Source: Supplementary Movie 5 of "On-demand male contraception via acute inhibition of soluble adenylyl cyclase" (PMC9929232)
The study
The authors give male mice a single dose of a small-molecule inhibitor of sAC, the bicarbonate-regulated enzyme that makes cAMP in sperm, and test sperm function and male fertility. They compare two inhibitors, TDI-10229 and TDI-11861, with vehicle.

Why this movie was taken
It is one of a set comparing sperm from males injected with vehicle or either inhibitor. Here C57BL/6J males received 50 mg/kg TDI-10229 intraperitoneally; one hour later sperm were taken from the cauda epididymis and diluted into inhibitor-free, non-capacitating medium. Single panel: unlabelled sperm appear bright on a dark background, with no fluorescent marker; the teal frame is only a treatment colour code. The printed '1 h' is time after injection, not a running clock. The methods describe motility recording at 37 °C on 100 µm deep slides with a computer-assisted sperm analyser at 60 frames per second; playback speed and scale of this file are not stated.

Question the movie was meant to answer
How do epididymal sperm from a TDI-10229-injected male move, if at all, after dilution into medium without inhibitor?

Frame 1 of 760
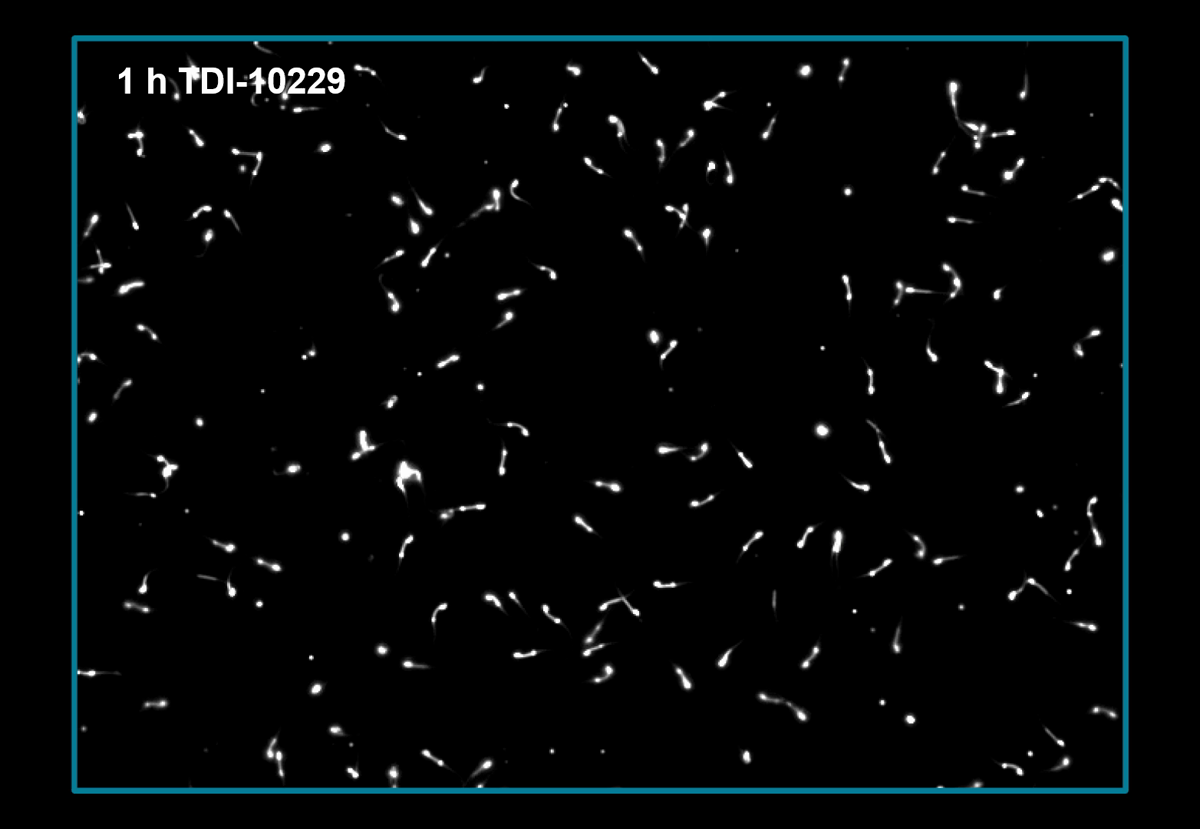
These are mature mouse sperm from the cauda epididymis, each a head joined to a mitochondria-packed midpiece and a long, thinner tail, with an axoneme whose dynein motors bend the flagellum using ATP. The epididymis stores sperm almost motionless. On release, bicarbonate and calcium normally activate sAC, and the cAMP it makes drives PKA, which supports a faster, progressive beat; in other work, sperm genetically lacking sAC cannot swim progressively.

The experiment asks whether inhibition that began inside the male outlasts removal of the drug. Dilution lowers free TDI-10229, so an inhibitor that leaves sAC quickly should let cAMP synthesis, and with it beating, recover; one that stays bound should not.

The sperm are now mostly dispersed and point in all directions, with a few touching or clumped. Light scattering picks out the heads and midpieces, while the tails beyond fade away. Many cells carry a second bright spot at the far end of the midpiece, probably a retained cytoplasmic droplet, common in cauda sperm. Some midpieces are straight and others curved, but a still frame cannot separate an active bend from a fixed one, so whether sAC signalling is supporting motility remains open.

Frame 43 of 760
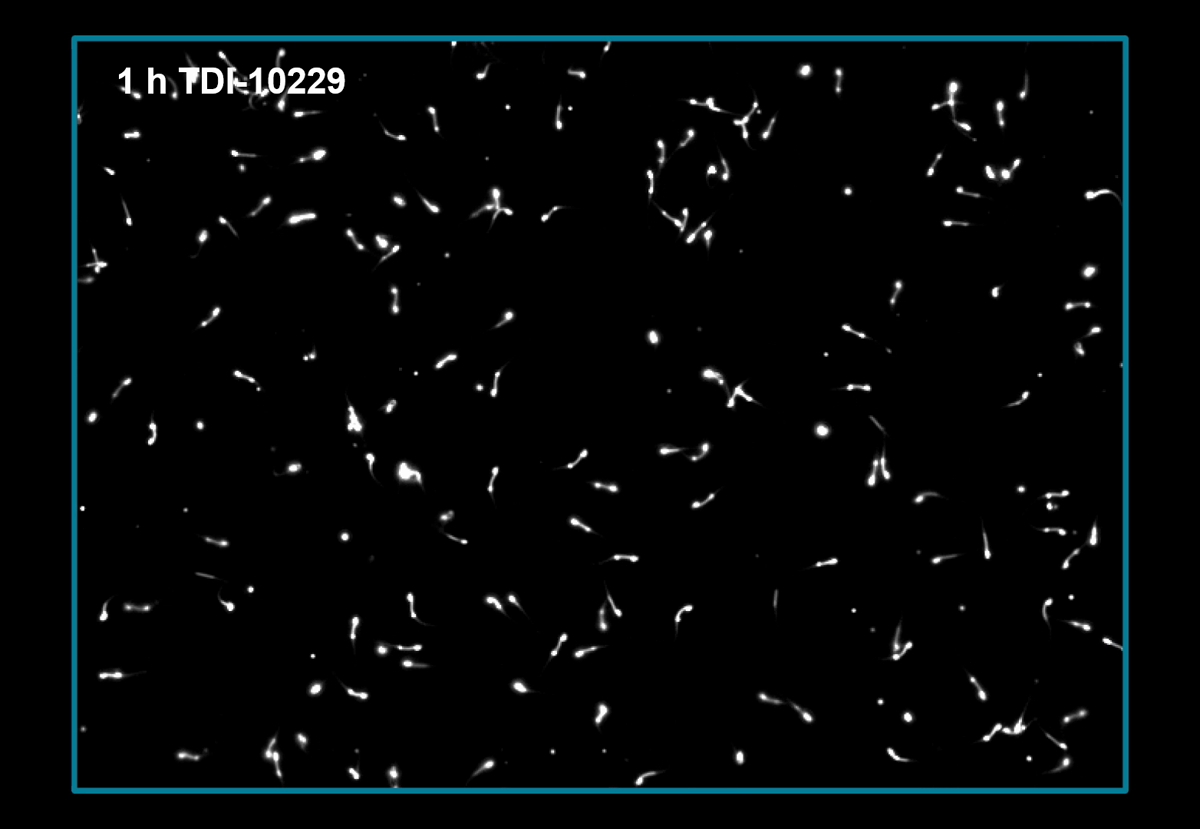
Many of these sperm are swimming, so their axonemal dyneins have ATP and are driving an effective beat. Swimmers leave their starting places while roughly a third of the cells keep the same position, which rules out bulk flow. Midpieces alternate between straight and curved as the swimmers travel, consistent with active bending. Their paths differ: some run fairly straight or meander, but many bend steadily round, and several sperm trace most of a circle, some clockwise and some anticlockwise. In other work, mouse sperm circle like this when they beat asymmetrically without rolling about their long axis, and the side facing the glass sets the direction (PMC4354980). One swimmer reaches an immobile pair low in the field, lingers, then is gone, leaving the pair in place.

Sperm without sAC do not progress, so this movement suggests that enough sAC–cAMP–PKA signalling is available, probably because TDI-10229 dissociated after dilution. Incomplete inhibition in the male could look the same. The immobile fraction need not reflect drug: dead, damaged or stuck sperm are common in such preparations, and vehicle controls are needed to judge it.

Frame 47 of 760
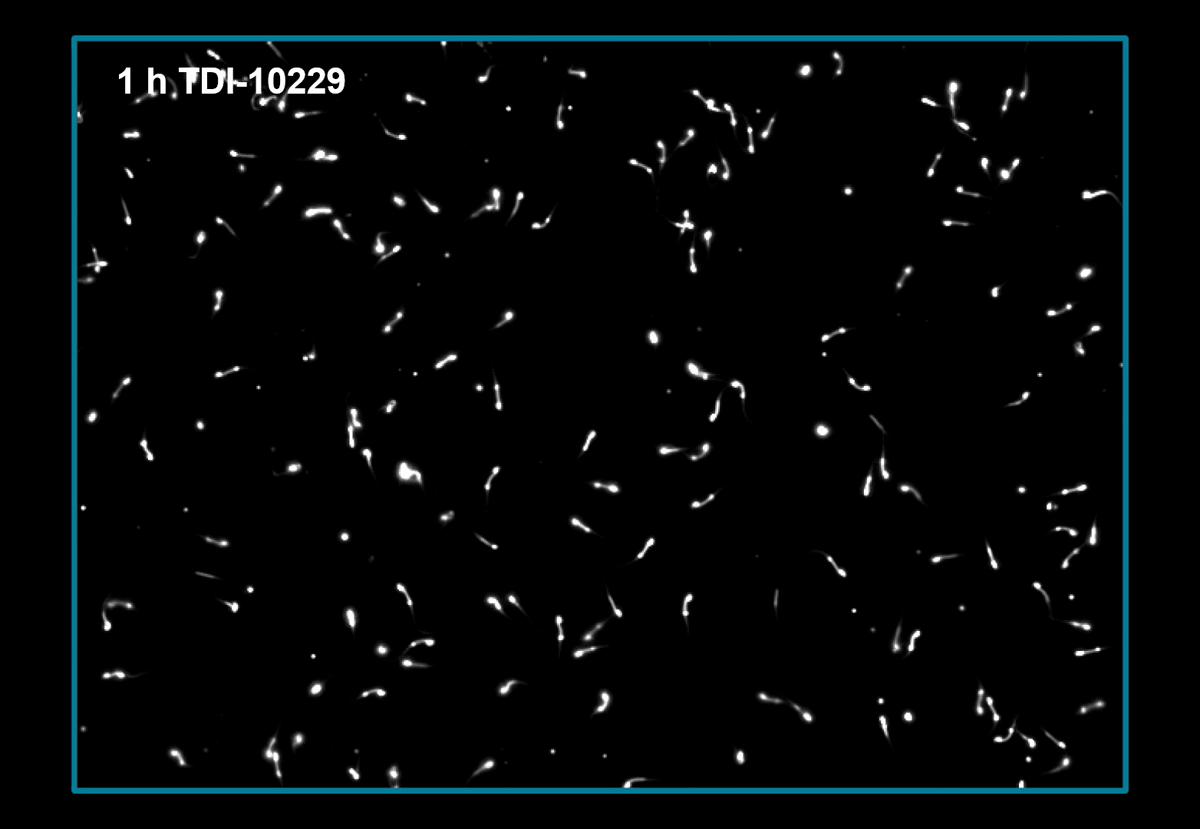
The swimmers' flagella are converting bending into forward travel, which is the useful sign here: in other work, sAC-deficient sperm still twitch or vibrate, so bending alone would not show that the pathway works. One sperm near the centre is nearly straight, then arches its midpiece, then straightens again, and by then has advanced roughly a midpiece length with its head swung to a new heading. A neighbour above it bends and straightens while moving headfirst.

These passing bends fit axonemal dyneins switching on and off along different doublets, with the head swinging in reaction to the tail. The swinging means the path of the head exceeds net progress, so a few frames cannot establish straight swimming. Beat frequency also stays unknown without the playback rate.

Close by, a side-by-side pair and several single sperm hold both position and midpiece shape, so the motile and immotile cells share the same fluid. The movement supports working sAC signalling, but does not measure cAMP.

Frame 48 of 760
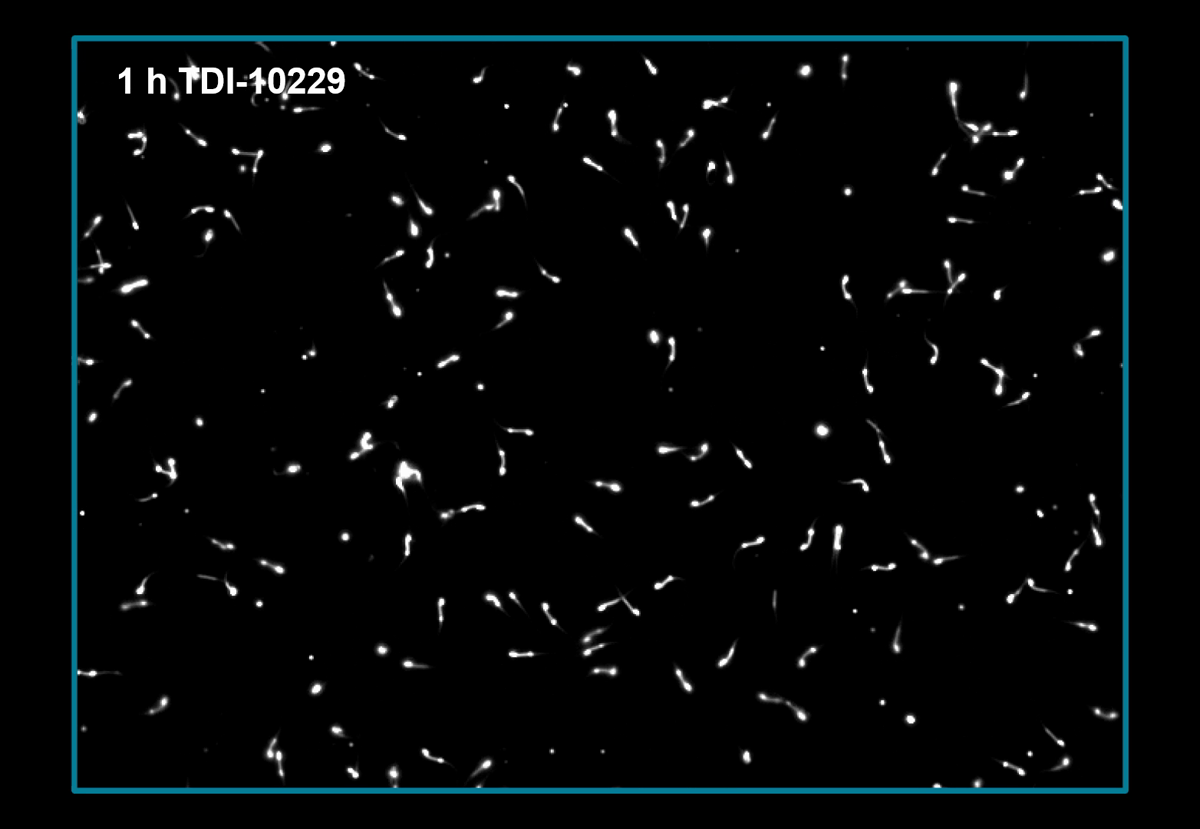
The swimmers have not surged: nearly all of them change place and heading at once, far beyond what a flagellar stroke could drive, and they land within about one stroke of where they stood at frame 1. Independently beating sperm could not retrace their paths together, so the recorded bout has restarted. Single static cells keep almost the same position and midpiece shape, and small particles shift only slightly, which excludes a change of field or bulk drift. Speeds, and the fates of individual swimmers, cannot be read across the jump.

Read as end against start, the upper-middle sperm begin the bout more dispersed than they finish it, because swimmers enter that area. One sperm begins against the bright clump left of centre and is clear of it by the end. Many sperm therefore redistribute within one bout, which fits sAC signalling working after dilution, but the replay cannot show whether that motility lasts. The static cells remain ambiguous without vehicle controls.

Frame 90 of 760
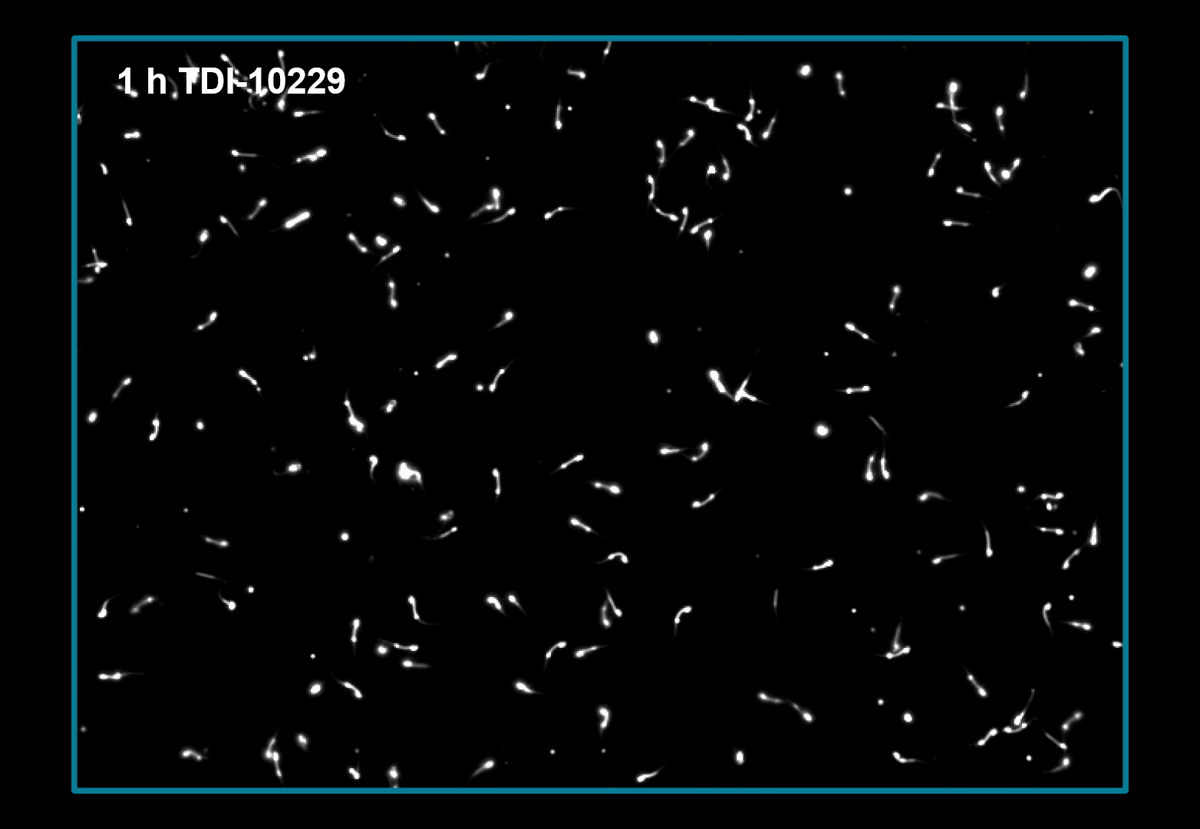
The flagella drive two kinds of travel in this bout. Some sperm hold a course through repeated bends: low in the field, two neighbouring swimmers each cover a few midpiece lengths on a fairly steady heading, one ending across a stationary sperm. Many others turn continuously, and several come most of the way round a circle, in either direction. Midpieces arch and straighten in both kinds, so alternating bends still rectify into travel, consistent with enough cAMP–PKA signalling. The circlers probably beat asymmetrically without rolling, so the bias is never averaged out. Circling is not by itself hyperactivation, which this non-capacitating medium is not designed to support, and it yields little net progress.

A few sperm turn on the spot: left of centre, one keeps its head in place while its tail sweeps through about half a turn, like the tethered spinning of mouse sperm held by the head (PMC4354980). The low immobile pair stays put while a swimmer meets it and leaves, so this contact did not end in stable agglutination. The same encounter was seen before the restart, so this is the same bout again.

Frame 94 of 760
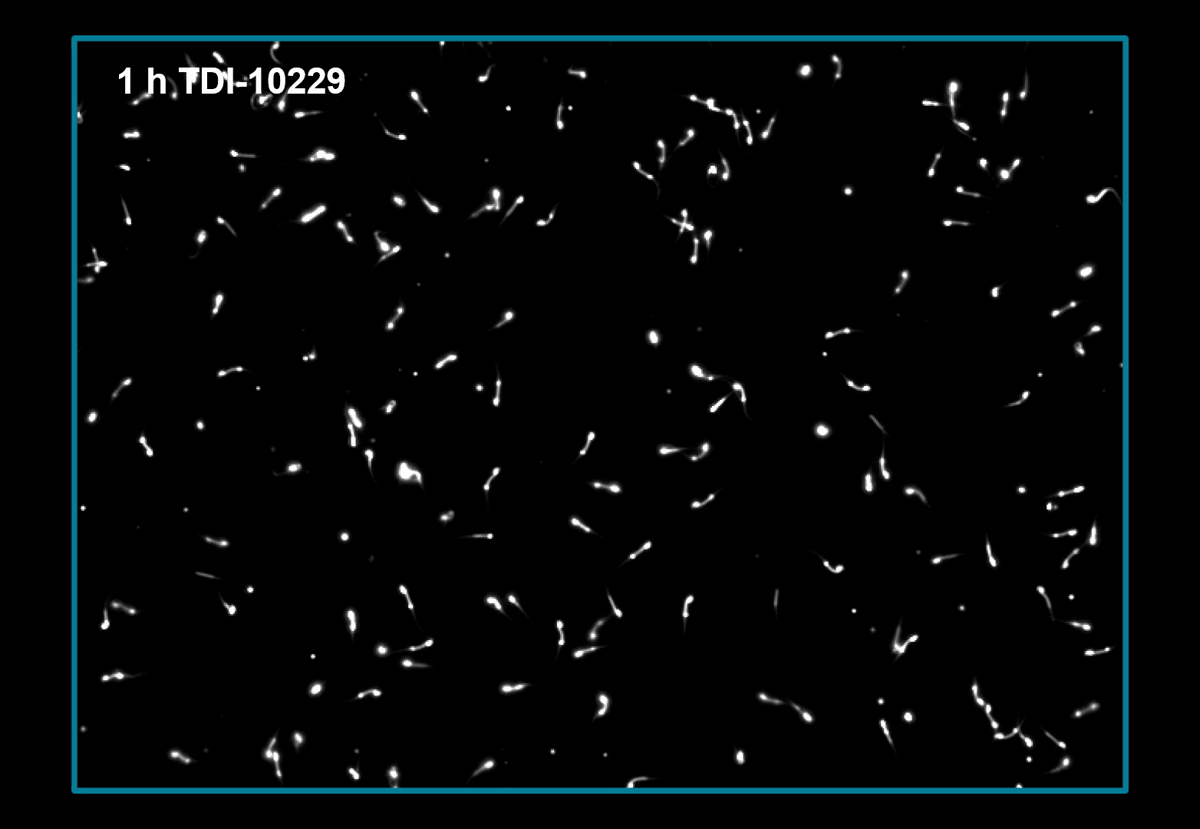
Axonemes are beating in at least some cells that do not travel, so lack of progress and lack of dynein activity are not the same thing here. Left of centre, the sperm that was turning on the spot keeps its head end in place while its midpiece swings from one side to the other and gains a bend, continuing the same rotation. Its head is probably stuck to the glass, so the thrust turns the cell about the attachment instead of carrying it forward. Sticking would hide motility that sAC signalling may be supporting.

Around it, free sperm turn bending into travel: one straightens from a deep arch and moves on headfirst, while another runs nearly straight. Nearby single cells keep both shape and place. This very brief stretch supports functional sAC signalling after dilution but says nothing new about how long it lasts.

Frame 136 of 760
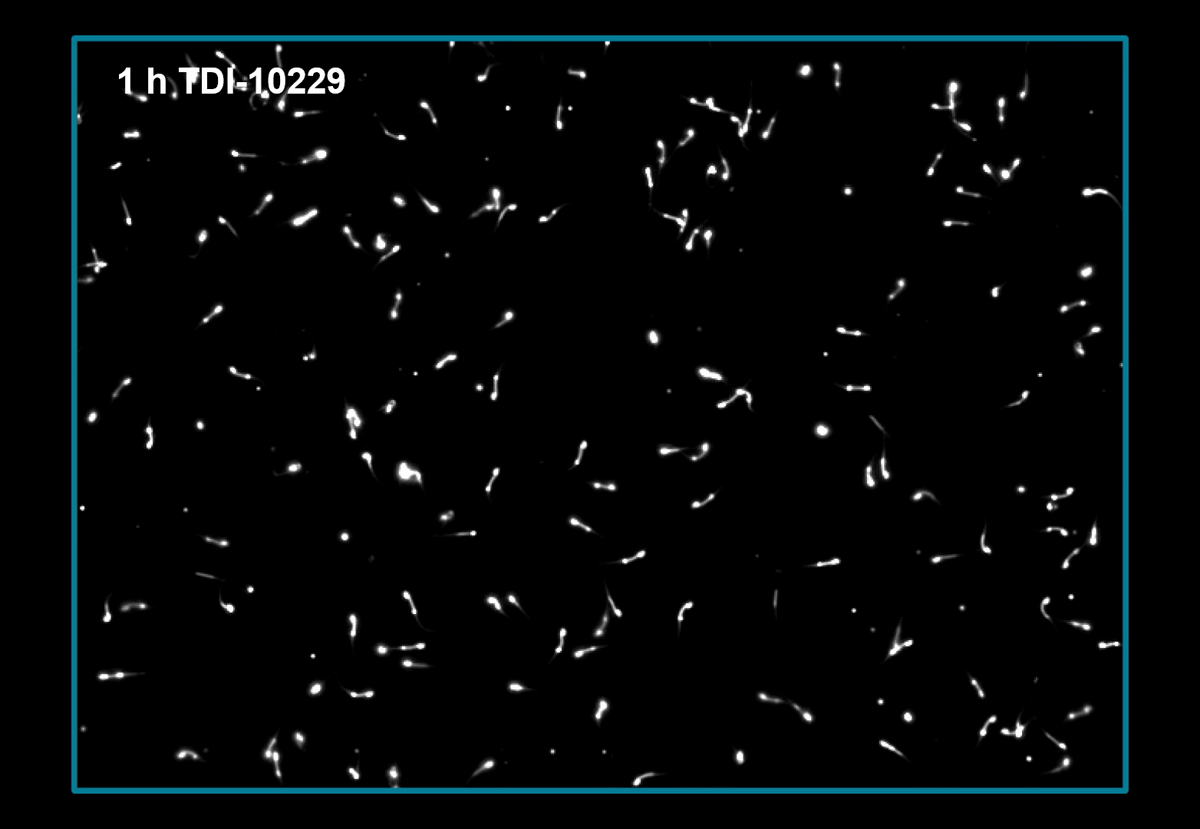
Dynein-driven swimming here is the same brief episode shown again, so it adds no new evidence that motility lasts. After the bout restarts, swimmers return to nearly the positions, headings and midpiece bends they had before, which independently beating cells could not do together.

Within the episode the biology holds up. In the lower right, one sperm advances through alternating midpiece bends on a fairly steady heading until it lies across a stationary cell, matching the encounter noted earlier, and the circling sperm again go round their circles. Repeated strokes yield travel, as expected if sAC–cAMP–PKA signalling is working after dilution.

The repeat also limits the immobile fraction. If each movie frame is one 60-per-second exposure, the roughly 47-frame cycle is under a second of life, so a sperm beating slowly or intermittently could pass for immotile.

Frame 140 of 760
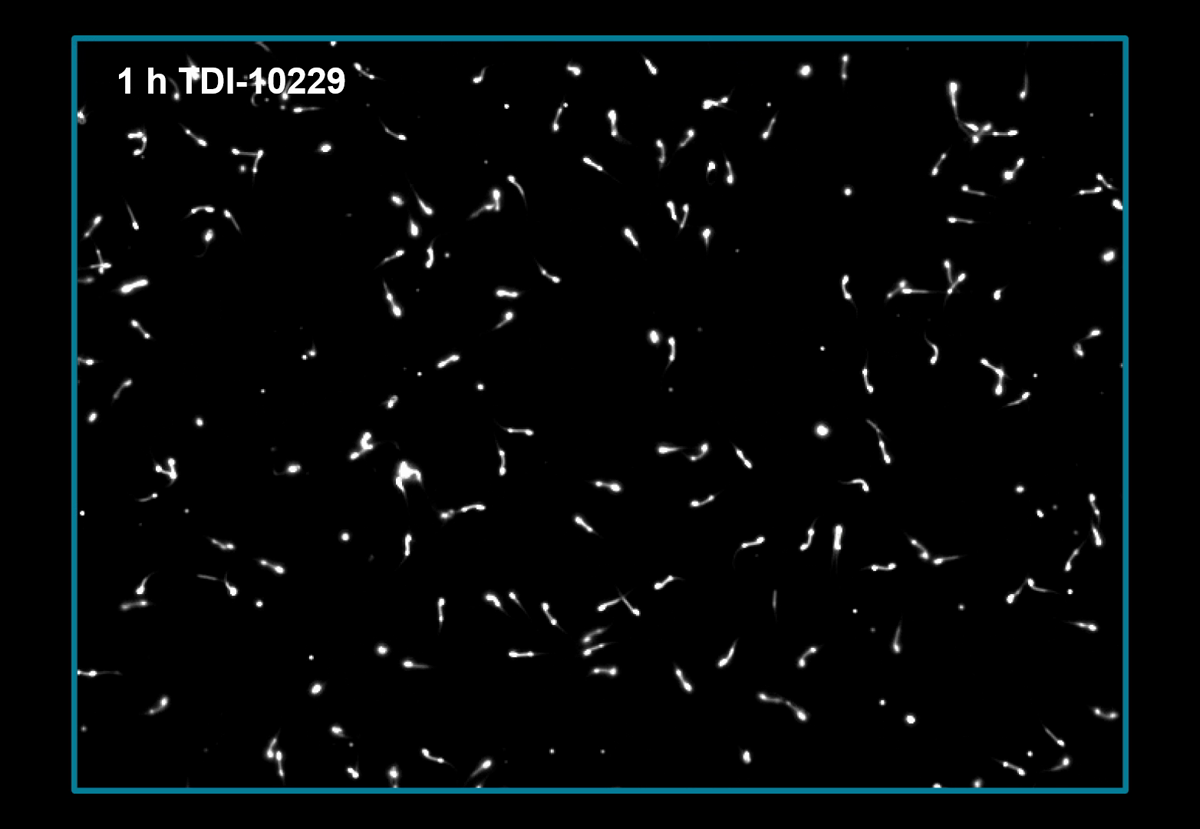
Dyneins are still reversing flagellar bends within a few frames, so the motile sperm are beating up to the end of this short episode. Left of centre, one sperm's midpiece swings into the opposite arch as the cell shifts, while another nearby straightens from a curve. These are quick, alternating strokes rather than slow twitching, though without a playback rate they give no frequency.

Then almost every swimmer changes place at once, too far for any stroke, while the bright clump and scattered single cells stay where they were. This is the bout restarting, not a burst of motility: the upper-middle sperm are dispersed again, as at the earlier restart.

With start and end side by side, the static cells hold position throughout, whereas a large share of the sperm travel. That fits sAC–cAMP signalling recovering after dilution, without showing how long it lasts.

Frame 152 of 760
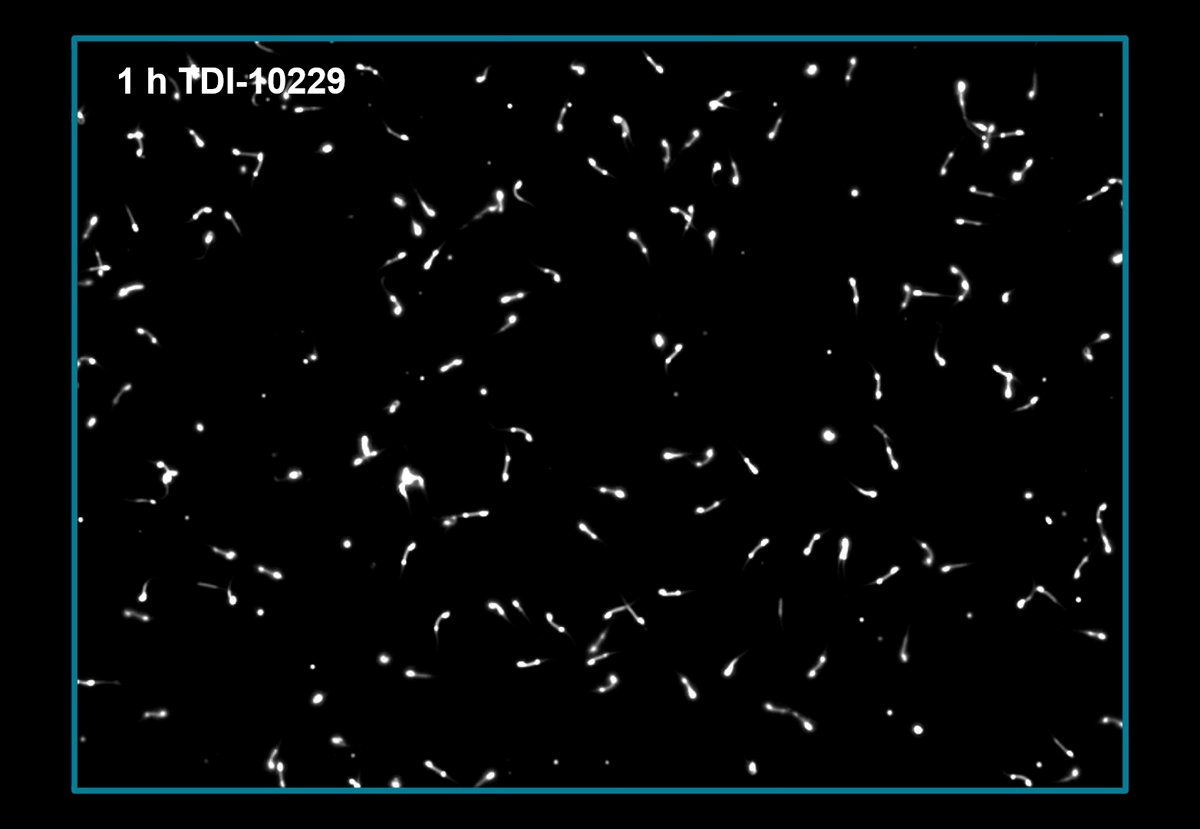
The flagella again turn bends into travel for about eight frames, before the swimmers snap back to nearly their frame 140 positions. Right of centre, two sperm forming a V part quickly and a third swims into the gap, so that contact was a crossing rather than agglutination. Below them, two swimmers converge on a stationary sperm, while another advances up and to the left, its midpiece arching and then straightening. Nearby, a touching pair and several single cells do not move on their own; their slight outward spread at the end grades across the field, as expected from rescaling at a splice.

The V and the separated swimmers reappear together, which independent beating could not produce, so the clip has probably been restarted early. The 47-frame cycle I described is therefore not regular. The reset adds no evidence about how long motility lasts, but the brief swimming still fits working sAC–cAMP–PKA signalling after TDI-10229 dilution.

